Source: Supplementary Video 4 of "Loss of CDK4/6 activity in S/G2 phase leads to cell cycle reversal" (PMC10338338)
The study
The authors film single human cells carrying fluorescent activity sensors, block mitogen signalling at different points in the cell cycle, and follow what each cell does next.

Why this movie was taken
It is a single-cell example in MCF7 cells (transformed breast epithelial cells), imaged first untreated and then with a CDK4/6 inhibitor added during S/G2 (time 0, dashed line). Top row, left to right: CDK2 sensor (green; mostly nuclear when CDK2 activity is low, more cytoplasmic when it is high), APC/C degron reporter (red; destroyed when APC/C is active, so it builds up when APC/C is off) and nucleus (blue, H2B-mTurquoise). The white arrow marks the cell of interest, and the crop follows it to keep it central. Image boxes 40 × 40 µm. The graph below plots this cell's CDK2 activity (green) and APC/C activity (red) against hours from treatment; the axis runs from about -22 to 44.6 h over 334 frames, roughly 12 min apart.

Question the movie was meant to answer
What happens to CDK2 activity, APC/C activity and division in this cell after the inhibitor is added?

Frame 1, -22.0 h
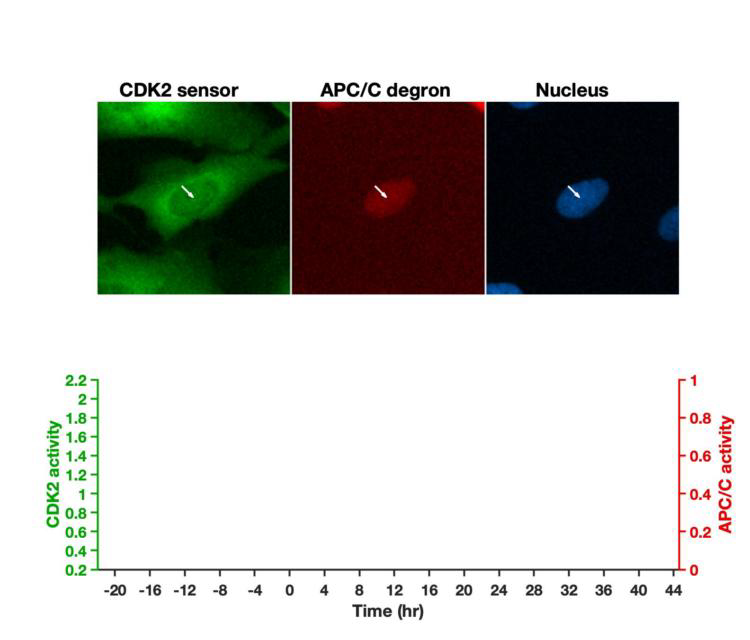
This MCF7 cell is cycling without drug, and it appears to be past the G1/S transition, in S or G2. Its nucleus holds clear APC/C degron signal, so the APC/C is off and the reporter is escaping destruction. The CDK2 sensor is dimmer in the nucleus than in the surrounding cytoplasm, which means CDK2 is phosphorylating it and driving its export. The smooth oval H2B nucleus shows uncondensed chromatin, so the cell is in interphase and not yet in mitosis. The plot is still empty, so I am judging activity from the images alone.

From other work, mitogens induce cyclin D, which activates CDK4/6. CDK4/6 starts Rb phosphorylation, releasing E2F to make cyclins E and A, which activate CDK2. CDK2 then helps keep Rb phosphorylated, and APC/C-Cdh1 is switched off near S-phase entry, letting cyclin A and other mitotic regulators accumulate. APC/C returns at mitosis and clears them.

In the textbook view, a cell past the restriction point no longer needs CDK4/6 and will divide regardless. The experiment tests this by inhibiting CDK4/6 in S/G2, 22 h from now. The present state probably belongs to the preceding cycle, giving an untreated division for comparison.

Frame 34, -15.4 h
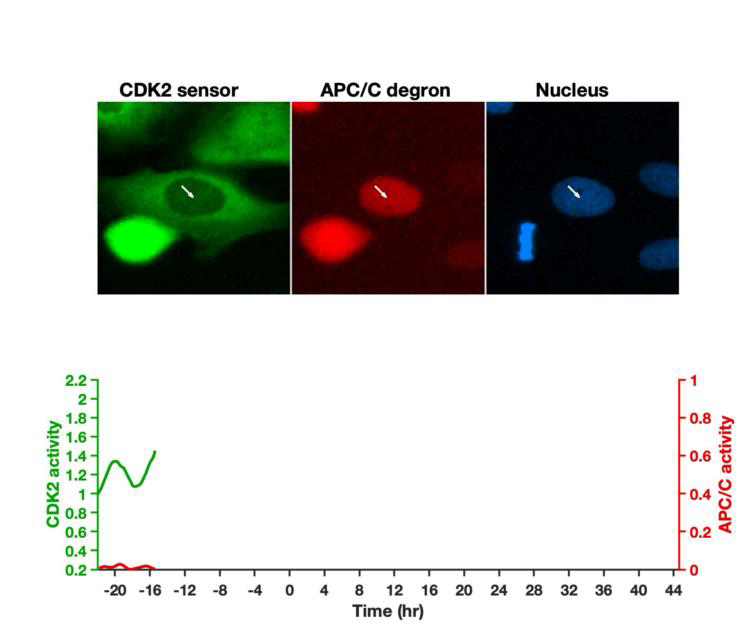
The marked cell is moving on through S/G2, with CDK2 activity rising overall while the APC/C stays off. Its degron reporter builds up steadily in the nucleus and plotted APC/C activity stays near zero, so new reporter is being made without being destroyed. In such cells, cyclin A is normally stabilised in the same way, which would feed CDK2. CDK2 activity goes from about 1.0 to 1.35, dips to about 1.1 near -17.6 h, then climbs to about 1.45 as the sensor leaves the nucleus more completely. With the APC/C still off, the dip is not a cell cycle exit; it may be a real fluctuation or measurement noise from the cell's changing shape. The nucleus also enlarges, as expected during DNA replication, but its chromatin remains uncondensed.

A neighbour shows what should come next: within about an hour it goes from a degron-rich interphase nucleus to a rounded metaphase cell, its chromosomes aligned in a plate and its degron still intact but spread through the cell, consistent with nuclear envelope breakdown.

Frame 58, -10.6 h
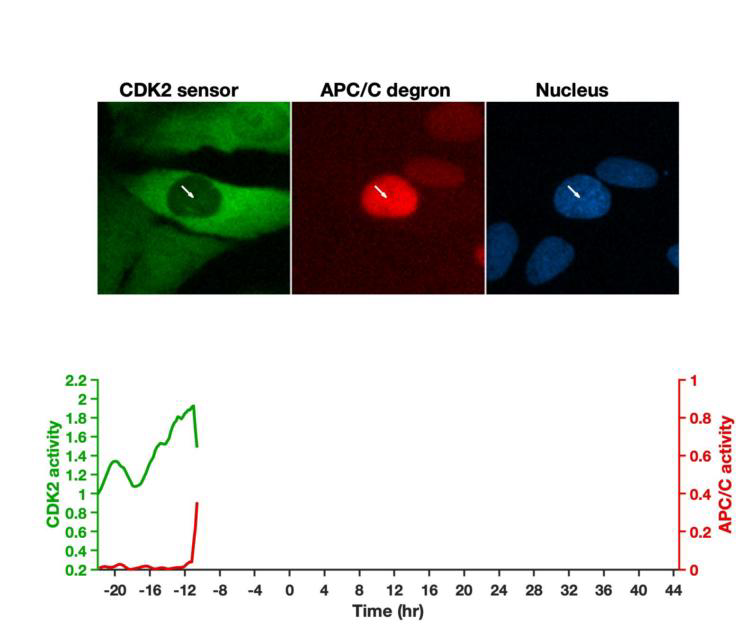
The marked cell is finishing G2 and is probably entering prophase, about 10 h before drug. CDK2 activity climbs from about 1.45 to 1.9 as the nucleus is cleared of sensor further; close to mitosis, CDK1 may contribute, since sensors of this type can also report it. The degron keeps accumulating, and the nucleus becomes rounder and more compact, with grainier chromatin that suggests early condensation.

The last plotted points, CDK2 falling to about 1.5 and APC/C jumping to about 0.35, do not match the cell: its degron is still bright and nuclear, and the sensor still excluded. The traces are probably smoothed across the coming mitosis, so I would not read APC/C activation yet.

The neighbour has now shown that step. Its metaphase plate was replaced within about 0.8 h by interphase chromatin without visible degron, as expected if APC/C destroyed the reporter at division. Its daughters' nuclei no longer exclude the CDK2 sensor, indicating that CDK2 activity was reset to a lower level.

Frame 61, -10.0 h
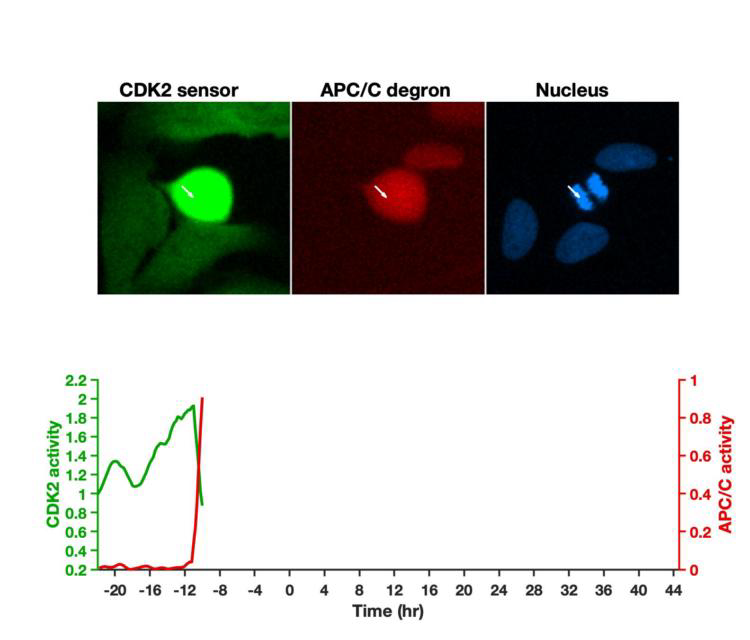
The marked cell breaks down its nucleus, aligns its chromosomes and begins separating them, all within about 0.6 h. This confirms the prophase reading and gives the untreated division for comparison. By -10.4 h its degron and CDK2 sensor spread through the whole cell around still-condensing chromatin, so the nuclear envelope has become permeable. It is a rounded metaphase cell at -10.2 h and in anaphase now, with two parallel chromosome masses. Its stronger sensor signal probably comes from rounding into a thicker cell, not from higher CDK2 activity.

Anaphase implies that the APC/C is already acting: from other work, APC/C-Cdc20 destroys securin and cyclin B, freeing separase to cut cohesin. Yet much of the degron remains, so its clearance lags or has only begun. The initial dimming was mainly dilution from the nucleus. Plotted APC/C near 0.9 therefore runs ahead of reporter loss, and the CDK2 fall to 0.9 is unreliable while no nucleus separates the sensor from cytoplasm.

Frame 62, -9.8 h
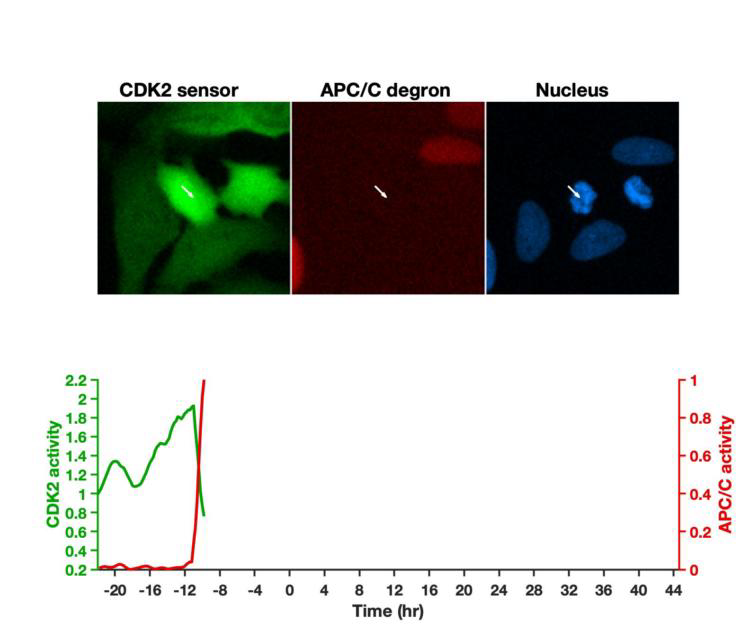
The marked cell completes chromosome segregation and has largely divided, while the APC/C clears its degron reporter. In about 12 minutes the reporter goes from bright throughout the anaphase cell to background in both daughters. Nearby nuclei keep theirs, so this is destruction in the dividing cell rather than bleaching, and sharing between daughters or flattening could not remove it so completely. The lag behind anaphase onset would fit a handover from APC/C-Cdc20 to APC/C-Cdh1, which from other work follows cyclin B loss. Plotted APC/C, now at 1, finally matches the images.

The daughters are separate bodies, already flattening, with at most a thin bridge between them. Their chromatin is compact and lobed, as in telophase, with decondensation only beginning. The CDK2 sensor is no longer excluded from the chromatin region, and its plotted activity falls to about 0.8. Loss of cyclin A probably contributes, but the value is provisional until re-formed nuclei can import the sensor. The arrow now follows one daughter, the cell that will meet the drug.

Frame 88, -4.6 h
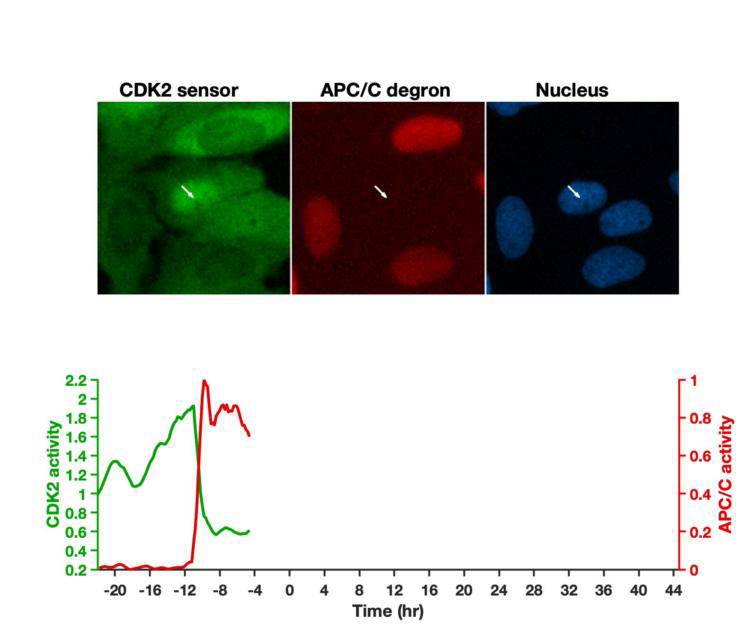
The marked daughter has settled into G1, with CDK2 low and the APC/C still on. Its chromatin decondenses within the first hour and its nucleus smooths into an oval. The re-formed nucleus holds more CDK2 sensor than the cytoplasm, so the post-mitotic fall was a real reset: plotted activity levels off near 0.6. No degron accumulates, consistent with APC/C-Cdh1 destroying new reporter. Plotted APC/C drops from about 0.85 to 0.7 late on, but without visible degron I would not call this inactivation.

Other work suggests that CDK4/6 must now begin Rb phosphorylation while CDK2 is weak. The sister is ahead on this path: its sensor is already even between nucleus and cytoplasm, while the marked nucleus still holds about 1.5 times as much as its cytoplasm.

Two adjacent cells, probably daughters of the neighbour that divided earlier, cross the next step: degron appears in their nuclei around -8 h and builds up while they exclude the CDK2 sensor. Their APC/C has turned off, as expected near S-phase entry. The marked cell has yet to do this before drug.

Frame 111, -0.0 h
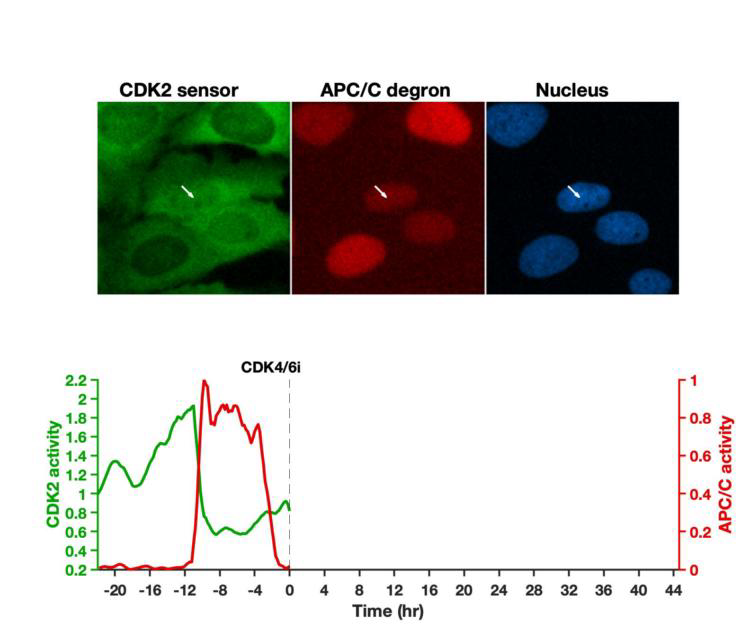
The marked daughter switches off APC/C-Cdh1 and probably enters early S phase just before drug. Plotted APC/C activity holds near 0.75 until about -3.6 h, then collapses to zero by about -1 h. Degron rises above background in the nucleus from about -2.4 h and brightens steadily, as expected once new reporter survives. The earlier dip to 0.7 partly recovered, so it was not the inactivation.

CDK2 starts rising first, from about 0.6 near -5 h to 0.9, and the sensor goes from nuclear to nearly even with the cytoplasm. That order fits other work in which CDK2-cyclin E and Emi1 together inactivate APC/C-Cdh1 (PMC7576148). The final dip to about 0.8 is too small to interpret.

The sister gains degron at nearly the same time, although its sensor evened out some 2-3 h earlier. Its lead in CDK2 therefore did not become an equal lead in APC/C inactivation, and the two reach drug addition closely matched.

CDK4/6 inhibitor therefore arrives with CDK2 well below the mother's 1.9 peak. The mother spent at least 11 h with APC/C off before dividing, so this cell probably has most of S/G2 ahead.

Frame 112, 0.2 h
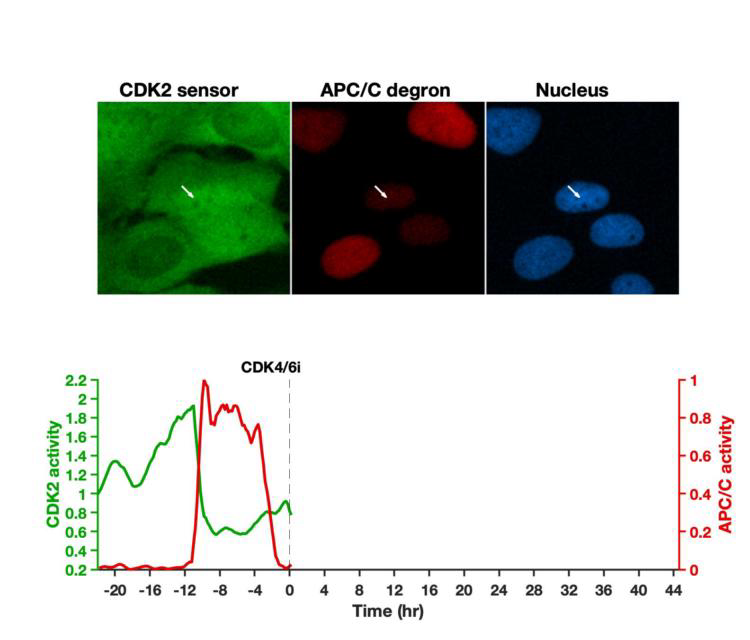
Within about 12 minutes of drug addition, the marked daughter shows more CDK2 sensor in its nucleus, while its APC/C stays off. The shift is shared: its nucleus becomes brighter than the cytoplasm, its sister loses its nuclear exclusion, and neighbours in S/G2 exclude the sensor less strongly. Because every cell responds at once, whatever its cycle stage, the handling is the likeliest cause: exchanging medium can disturb the cells or the focus. In this study's vehicle-treated example, CDK2 activity also dips at the moment of addition, from about 1.5 to 1.2, and then recovers. CDK4/6 is unlikely to have been phosphorylating the sensor directly, since in other work a sensor of this type lost its signal in cells lacking cyclins E and A and did not respond to CDK4/6 inhibition there (PMC7213986). A small early loss of CDK2 activity remains possible.

Plotted CDK2 slips only to about 0.8. As smoothing can carry later values backward, the dip just before drug may partly be this response.

Degron signal drops by a similar amount in every nucleus and in the cell-free background, so a haze was removed with the medium and the APC/C did not reactivate. The marked nucleus keeps its degron and plotted APC/C stays near zero, so the cell has not left S/G2.

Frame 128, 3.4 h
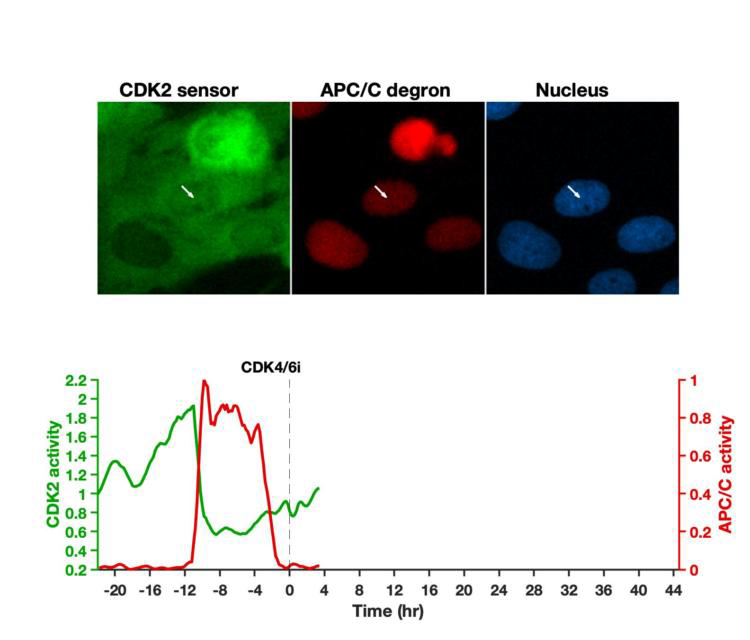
The marked cell continues into S phase despite 3.4 h of CDK4/6 inhibitor, with CDK2 activity rising and the APC/C off. The disturbance at drug addition is brief: sensor is most nuclear at 0.4 h, about 1.6 times the cytoplasm, and the two are even again by about 1 h. The sister follows the same course. Plotted CDK2 wavers near 0.8-0.9, then climbs to about 1.05, and the marked nucleus is now slightly darker than the cytoplasm in the sensor. Degron is dimmest near 0.6 h, then brightens in a slightly larger nucleus, and plotted APC/C stays near zero. Cyclin A should therefore be protected and able to sustain CDK2, which could keep Rb phosphorylated without CDK4/6. That is inference, because this movie reports neither cyclin A nor Rb, and continued progress for now does not prove commitment to divide.

The sister also gains degron, and the older S/G2 neighbour again clearly excludes the sensor. Recovery with the inhibitor still present is what a handling disturbance predicts, and it argues against a lasting drug effect on CDK2 at this stage.

A sensor-bright, rounded cell nearby has degron in two unequal bodies; without visible H2B, I cannot call it mitotic.

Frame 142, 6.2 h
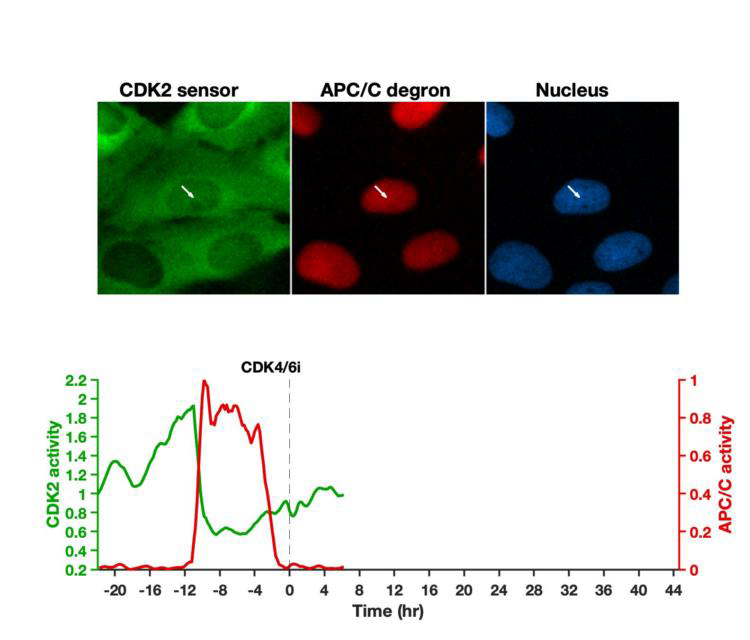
The marked cell stays in S/G2 about 6 h into CDK4/6 inhibition, holding intermediate CDK2 activity with its APC/C off. Its degron keeps brightening in the nucleus and plotted APC/C stays near zero, so newly made reporter still escapes destruction. CDK2 levels off near 1.05, then eases to about 1.0, yet the sensor remains dimmer in the nucleus than in the cytoplasm. That dip is no larger than earlier fluctuations, including the mother's without drug, so it isn't evidence of exit. The plateau could reflect slower cyclin A build-up, perhaps from weaker E2F output if Rb phosphorylation is slipping, or just normal variation; the movie can't separate these.

The sister also gains degron and excludes the sensor more clearly, so both daughters are still progressing.

The rounded neighbour's two degron bodies come together into one smooth nucleus within about an hour as the cell flattens. It keeps its reporter, so it was probably an interphase cell with a deformed nucleus, not a dividing one.

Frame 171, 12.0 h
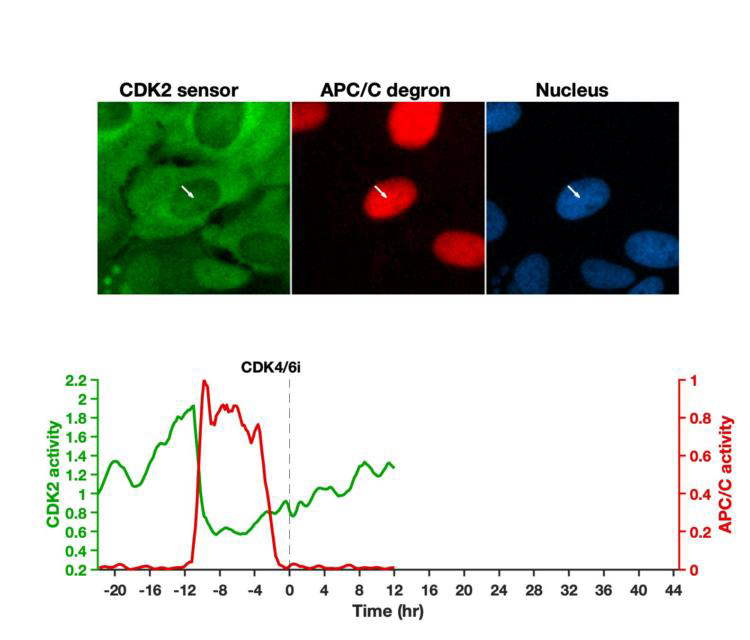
The marked cell is still advancing through S/G2 12 h into CDK4/6 inhibition, so its earlier CDK2 plateau was a pause rather than the start of an exit. CDK2 climbs from about 1.0 to 1.3 by 8.5 h, then hovers between 1.2 and 1.3, and the nucleus excludes the sensor more distinctly. Degron keeps brightening with plotted APC/C near zero, so cyclin A is probably still protected and feeding CDK2. CDK2 remains far below the mother's 1.9 peak, and the chromatin stays uncondensed about 13 h after APC/C inactivation. Slow progress is possible, but the mother's full S/G2 length wasn't seen. The sister keeps pace.

The older S/G2 neighbour divides in drug. Its chromatin condenses and its degron spreads through the cell at 8.4 h, a rounded cell with chromosomes scattered off the plate follows, and by 9.2 h the chromatin is in separate clumps and the degron is destroyed. Small H2B bodies persist beside a re-formed nucleus, probably micronuclei from faulty segregation. A second rounded cell, at the field edge, has degron at 10.2 h and clumped chromatin without it at 10.4 h, so it too probably divides. Cells further along when drug arrived can therefore still finish mitosis.

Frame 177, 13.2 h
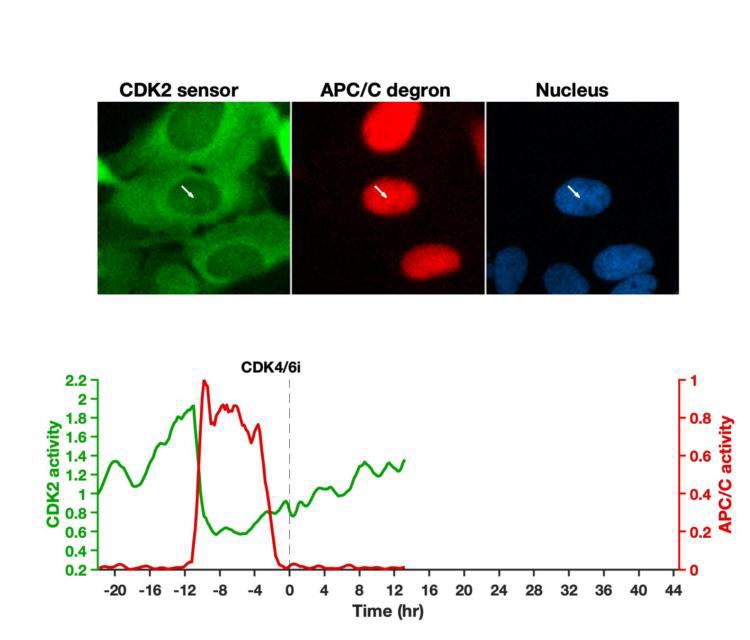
The marked cell remains in S/G2 about 13 h into CDK4/6 inhibition, and its CDK2 activity edges upward again. Plotted CDK2 dips to about 1.25, then recovers to about 1.35, and the sensor stays excluded from the nucleus. The rise barely exceeds earlier fluctuations, so it shows maintained activity more than acceleration. Degron stays bright with plotted APC/C near zero, and chromatin remains uncondensed, with no sign of mitotic entry.

A degron-positive neighbour probably enters mitosis in drug. At 12.8 h its reporter abruptly becomes dim and diffuse while its chromatin looks brighter and clumped, which fits nuclear envelope breakdown and dilution rather than APC/C destruction. It then leaves the field, so its division is not seen.

Nearby degron-free cells, perhaps products of the earlier division, keep more sensor in the nucleus than in the cytoplasm. Low CDK2 with APC/C on fits G1 or quiescence; without CDK4/6, they probably struggle to rebuild CDK2.

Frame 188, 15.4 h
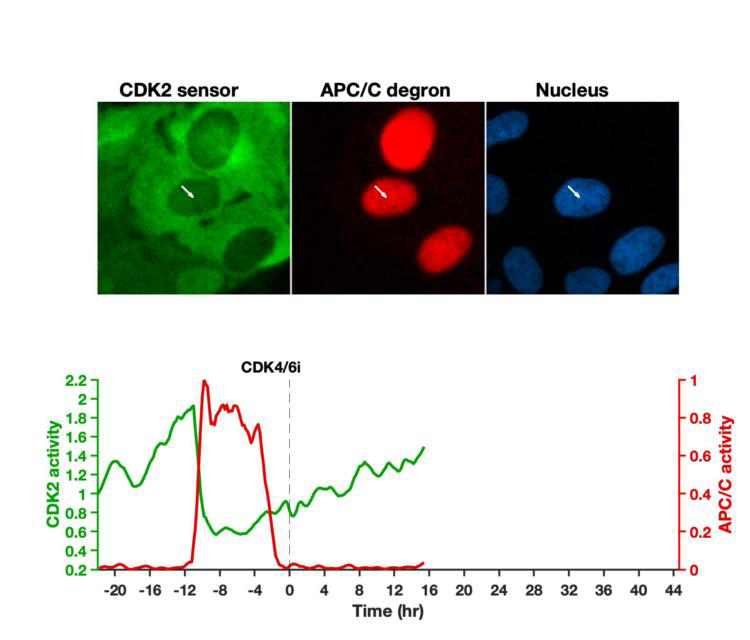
The marked cell pushes further through S/G2, and its CDK2 activity now rises clearly above the level it had held since about 8.5 h. Plotted CDK2 pauses near 1.3-1.35, then climbs to about 1.5 in the last hour, and its nucleus excludes the sensor distinctly. CDK2 activity is therefore still building 15 h after CDK4/6 was inhibited, probably supported by cyclin A that escapes destruction while the APC/C is off. It is still short of the mother's 1.9 peak, and the chromatin remains uncondensed, so mitosis has not begun.

Degron stays nuclear but has stopped brightening since about 14 h, and may be slightly dimmer. Plotted APC/C ends near 0.03, within its earlier flicker, so this could be a balance of synthesis and loss, or a small focus change, rather than reactivation.

The sister, now just below, begins to pull ahead. The two excluded the sensor about equally until 14 h, but the sister's nucleus has since fallen to less than half its cytoplasmic level, as the mother's did before mitosis, while the marked nucleus stays near two thirds. Two cells born together and given drug together are thus starting to differ in CDK2. A degron-free cell beside the sister keeps sensor in its nucleus, so an APC/C-on cell remains low.

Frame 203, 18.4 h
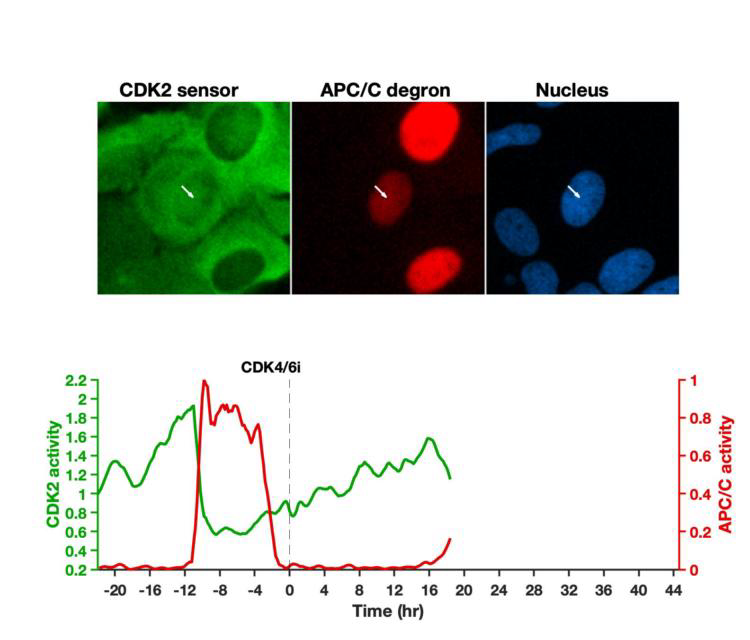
The marked cell is turning back from S/G2 without entering mitosis: its CDK2 activity falls while its degron reporter is destroyed inside an intact interphase nucleus. CDK2 peaks near 1.6 at about 16 h, then drops to 1.15, and the sensor becomes nearly even between nucleus and cytoplasm. Degron starts to fall at about 15.5 h, slightly before CDK2 peaks, and is down to a little under half by 18.4 h. The sister and another neighbour keep theirs and still exclude the sensor, arguing against bleaching or focus. The reporter never spreads into the cytoplasm and the chromatin stays uncondensed, so this is not mitotic dilution.

Plotted APC/C rises only to about 0.16, which fits gradual interphase reactivation, probably of APC/C-Cdh1, unlike the mother's abrupt mitotic clearance. Without CDK4/6, Rb may regain control of E2F, cutting cyclin A and Emi1 synthesis; weaker CDK2 and returning APC/C would then reinforce each other. p53-p21 signalling is another possibility. The slight dimming I discounted at 15.4 h was probably the beginning. Because the sister shares the cell's birth, APC/C timing and drug exposure, a small difference in CDK2 activity may be enough to separate them.

